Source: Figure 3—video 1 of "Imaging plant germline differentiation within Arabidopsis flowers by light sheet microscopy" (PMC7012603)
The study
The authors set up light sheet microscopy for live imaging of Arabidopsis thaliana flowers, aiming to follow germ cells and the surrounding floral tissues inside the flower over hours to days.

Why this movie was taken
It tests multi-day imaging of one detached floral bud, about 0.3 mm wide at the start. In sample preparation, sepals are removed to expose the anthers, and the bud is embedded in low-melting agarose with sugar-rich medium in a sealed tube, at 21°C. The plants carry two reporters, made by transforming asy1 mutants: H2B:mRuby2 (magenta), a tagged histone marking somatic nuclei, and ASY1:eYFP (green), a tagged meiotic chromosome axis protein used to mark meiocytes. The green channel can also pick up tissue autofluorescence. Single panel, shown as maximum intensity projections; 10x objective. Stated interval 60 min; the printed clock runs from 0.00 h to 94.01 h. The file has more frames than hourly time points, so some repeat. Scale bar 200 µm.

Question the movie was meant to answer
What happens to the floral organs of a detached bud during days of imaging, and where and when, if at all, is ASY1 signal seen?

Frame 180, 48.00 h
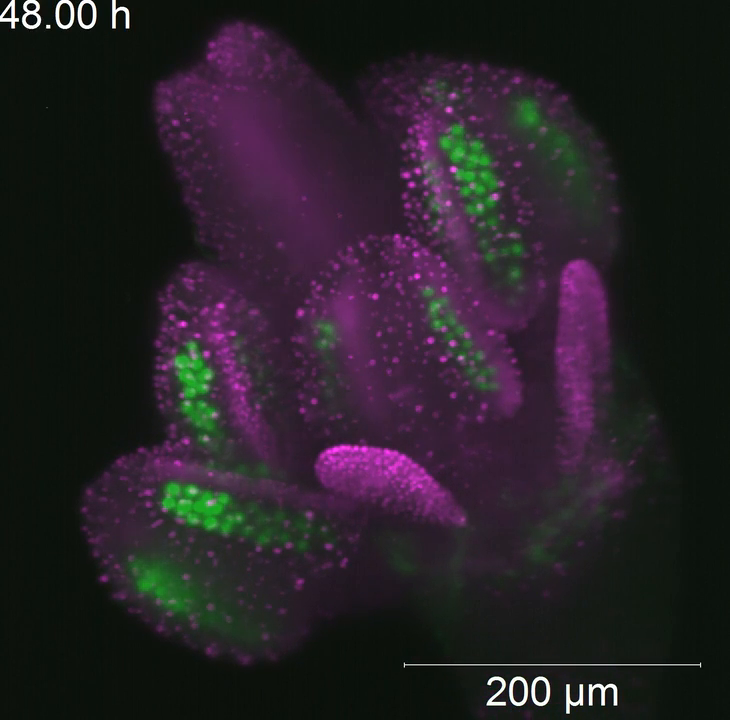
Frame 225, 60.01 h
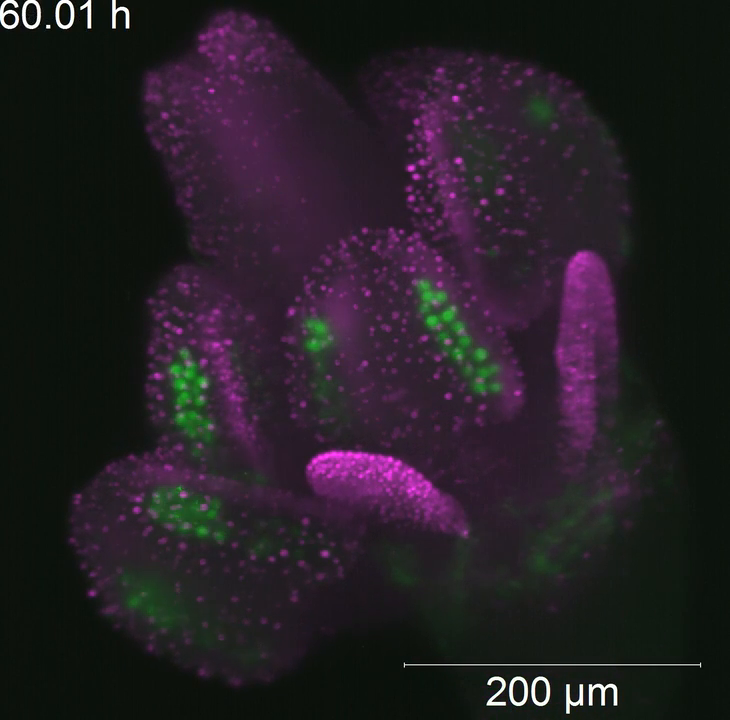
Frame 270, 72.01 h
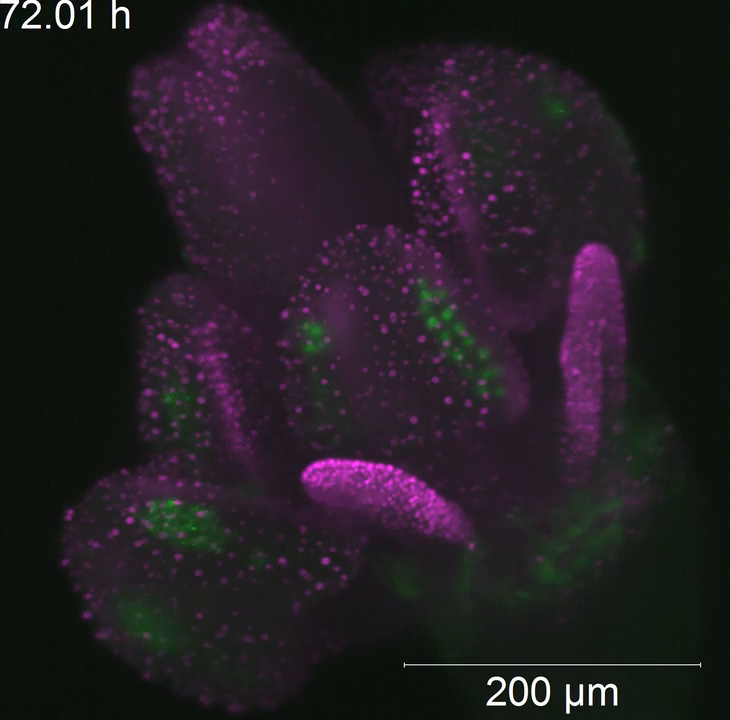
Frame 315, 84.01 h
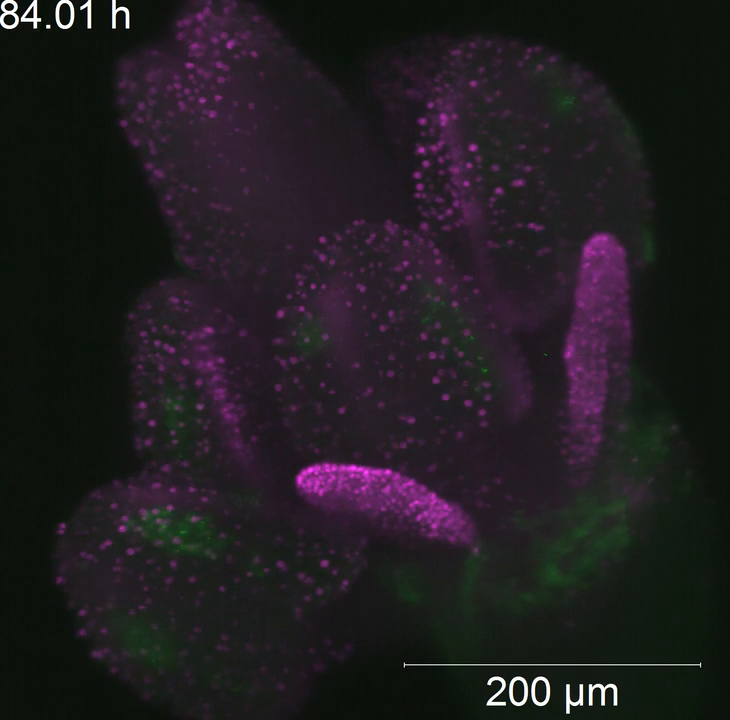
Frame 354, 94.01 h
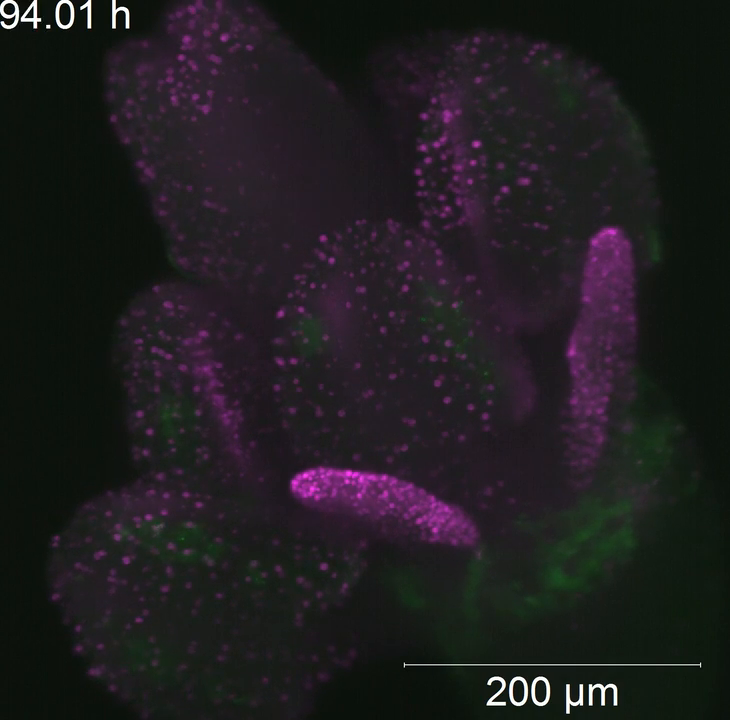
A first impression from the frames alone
Nuclear ASY1 is lost in two steps: slow dimming inside round nuclei, then abrupt dissolution into haze that runs from tip to base. Seen: nuclear spots dim for hours while keeping their outline. They then blur into an even haze within about 2 to 3 h along the whole lobe. In the central anther, spots are discrete at 75 to 76 h and gone by 78 h. The notes record the tip blurring before the base in both lobes. Known: ASY1 is depleted from axes as homologues synapse, and Arabidopsis meiotic nuclear envelope breakdown takes minutes. Inference: a retained nucleoplasmic pool may be released at envelope breakdown, with a signal or shared cytoplasm ordering exit from prophase along the lobe. That would make bulk ASY1:eYFP a low-magnification marker of the end of prophase I. A gradient of meiotic age set up at entry could give the same order without any travelling signal.

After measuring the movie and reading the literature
Meiotic axis protein fades, then spills from nuclei
In one living flower bud a tagged meiotic chromosome protein dims for hours inside the nuclei of pollen-forming cells and then, in about half of the spots tracked, loses its nuclear outline within an hour, most likely because the nuclear envelope opens, but the claimed tip-to-base order appears in only two of four anther lobes.

Pollen mother cells load ASY1 on chromosome axes early in meiosis and strip it off as homologues synapse. The first reader proposed that the leftover nuclear pool fades slowly, then dissolves abruptly from lobe tip to base, perhaps at nuclear envelope breakdown. The decisive test, ASY1 with an envelope marker in anthers every few minutes, cannot be run on these movies.

The spatial claim fails to generalise. Release is tip-first in 2 of 4 lobes: the lowest (rho 0.55-0.73, tip half only) and the central (0.29-0.78, essentially one sampling interval). The left lobe has no consistent direction and the upper-right is flat to base-first. Hour of ASY1 onset does not predict hour of release in any lobe. The paper reports the opposite direction, by about four minutes, for chromosome segregation. Loose asynchrony is enough.

The two steps are partly upheld, in one bud. In 4 of 4 lobes nuclear ASY1 falls for many hours while nuclei stay discrete; in the central lobe it drops from 38.1 to 14.1 between 64 and 76 h while H2B falls only from 54 to 46. Lobes fade at different times, so bleaching is not the main cause. All four then become hazy. The central lobe is discrete at 76 h and hazy at 78 h, with overlying H2B nuclei still visible, although red sharpness also slips from 3.21 to 2.77. Abruptness is not universal: contrast halves within one hour in 22 of 45 tracked spots in three lobes. Others are slower, dim or obscured. Speckles, overlooked by the reader, follow in 3 of 4 lobes; the paper reports them from 55 h and arrows them in Figure 3.

Envelope breakdown is the best explanation but is inferred. In one ovule meiocyte imaged with chromatin every 10 min, ASY1 is compact at 3.33 h, intermediate at 3.50 h, and cell-wide at 3.67 h beside condensed bivalents; it is nuclear again after meiosis I. Figure 5E calls the diffuse stage diakinesis. That cell did not show the preceding slow dimming (85 to 82). Prusicki and colleagues saw male envelope breakdown finish within one or two 5 min frames, compatible with the faster cases here. The paper's text puts ASY1's loss from chromatin by diplotene, slightly earlier than its ovule figure shows release.

Overall, the nuclear-to-cytoplasmic transition is already in the source paper. What remains is a modest refinement: slow decline separated from faster release, with per-cell hours. The cause of either step in anthers is untested.

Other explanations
1. Release in diplotene by export or lost nuclear retention, envelope intact (the paper's text: depleted from chromatin by diplotene, forming cytoplasmic aggregates). For: earliest speckles at 55 h in 1 near-tip cell; about half the tracked spots do not show a one-hour drop. Against: release coincides with condensed bivalents in 1 ovule meiocyte, and signal re-enters nuclei afterwards. About 15%.
2. Focus or tissue shift. For: red sharpness drifts down (central 3.21 to 2.77 over 76-78 h). Against: H2B nuclei and later speckles resolve in the same place. About 2%.
3. Photobleaching or display scaling. Against: fixed display and no bleach correction stated; lobes fade at different hours. Under 3% for the haze step; a contributor to dimming, and gamma may exaggerate it.
4. Tip-to-base signal or shared-cytoplasm wave. For: 2 of 4 lobes tip-first. Against: 2 of 4 are not; one near-tip lowest-lobe cell releases 4-5 h ahead of the next cells in most settings; the paper reports the opposite sign for chromosome segregation, tip about 4 min later. Under 5%. Decisive test (minutes-scale imaging of many lobes, or mutants) cannot be run here.
5. Meiotic-age gradient set at entry. Against: ASY1 onset hour does not predict release hour within lobes (rho -0.04, -0.44, -0.08, 0.01; 0 of 4 positive), though onset scoring is crude and release in that call used the weaker raw-amplitude score. About 15% for the two tip-first lobes.

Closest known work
Nearest: PMC7012603 (opened; source). Same nuclear-to-cytoplasmic shift and speckles in pollen mother cells of this same movie, and the diffuse state at diakinesis in the ovule. Left as new: only the time separation of slow decline from faster release, and the per-cell release hours.
PMC6559805 Prusicki 2019 (opened at passages): envelope breakdown in live Arabidopsis male meiosis is rapid (22 of 10,671 time points at 10 min); in its Video 2 most cells break down at minute 75, the rest at 80. Same event class; REC8 and tubulin markers, not ASY1.
PMC6996576 Yang 2019 (opened at passages): ASY1:GFP removed from synapsed axes with PCH2; diffuse nuclear in some mutants, cytoplasmic as well in pch2. Supports a soluble pool; no release at envelope breakdown in the passages read.
PMC4504720 Lambing 2015 (one search abstract and passages): ASY1 depleted in zygotene as the synaptonemal complex forms; no late release in what I read.
Armstrong 2002 (cytoplasmic aggregates): known only through the source's citation, not opened.

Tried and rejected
Release times from raw nuclear amplitude mistook slow dimming for release in the left and upper-right lobes; rescored with local contrast at two scales and two thresholds. Tip-first order was not rescued there. Onset hour gave no positive correlation with release hour in any of 4 lobes. Focus loss, bleaching and repeated frames were checked and are not the main cause, with the residual sharpness drift reported. The one-hour-halving count was made by hand from the a check table for three lobes; the upper-right lobe's rows were truncated. A second ovule in Fig 5-video 5 is cut by the image edge and not counted. Searches for earlier reports of ASY1 release at envelope breakdown or of waves along a locule found none; title and abstract searches are a weak negative.

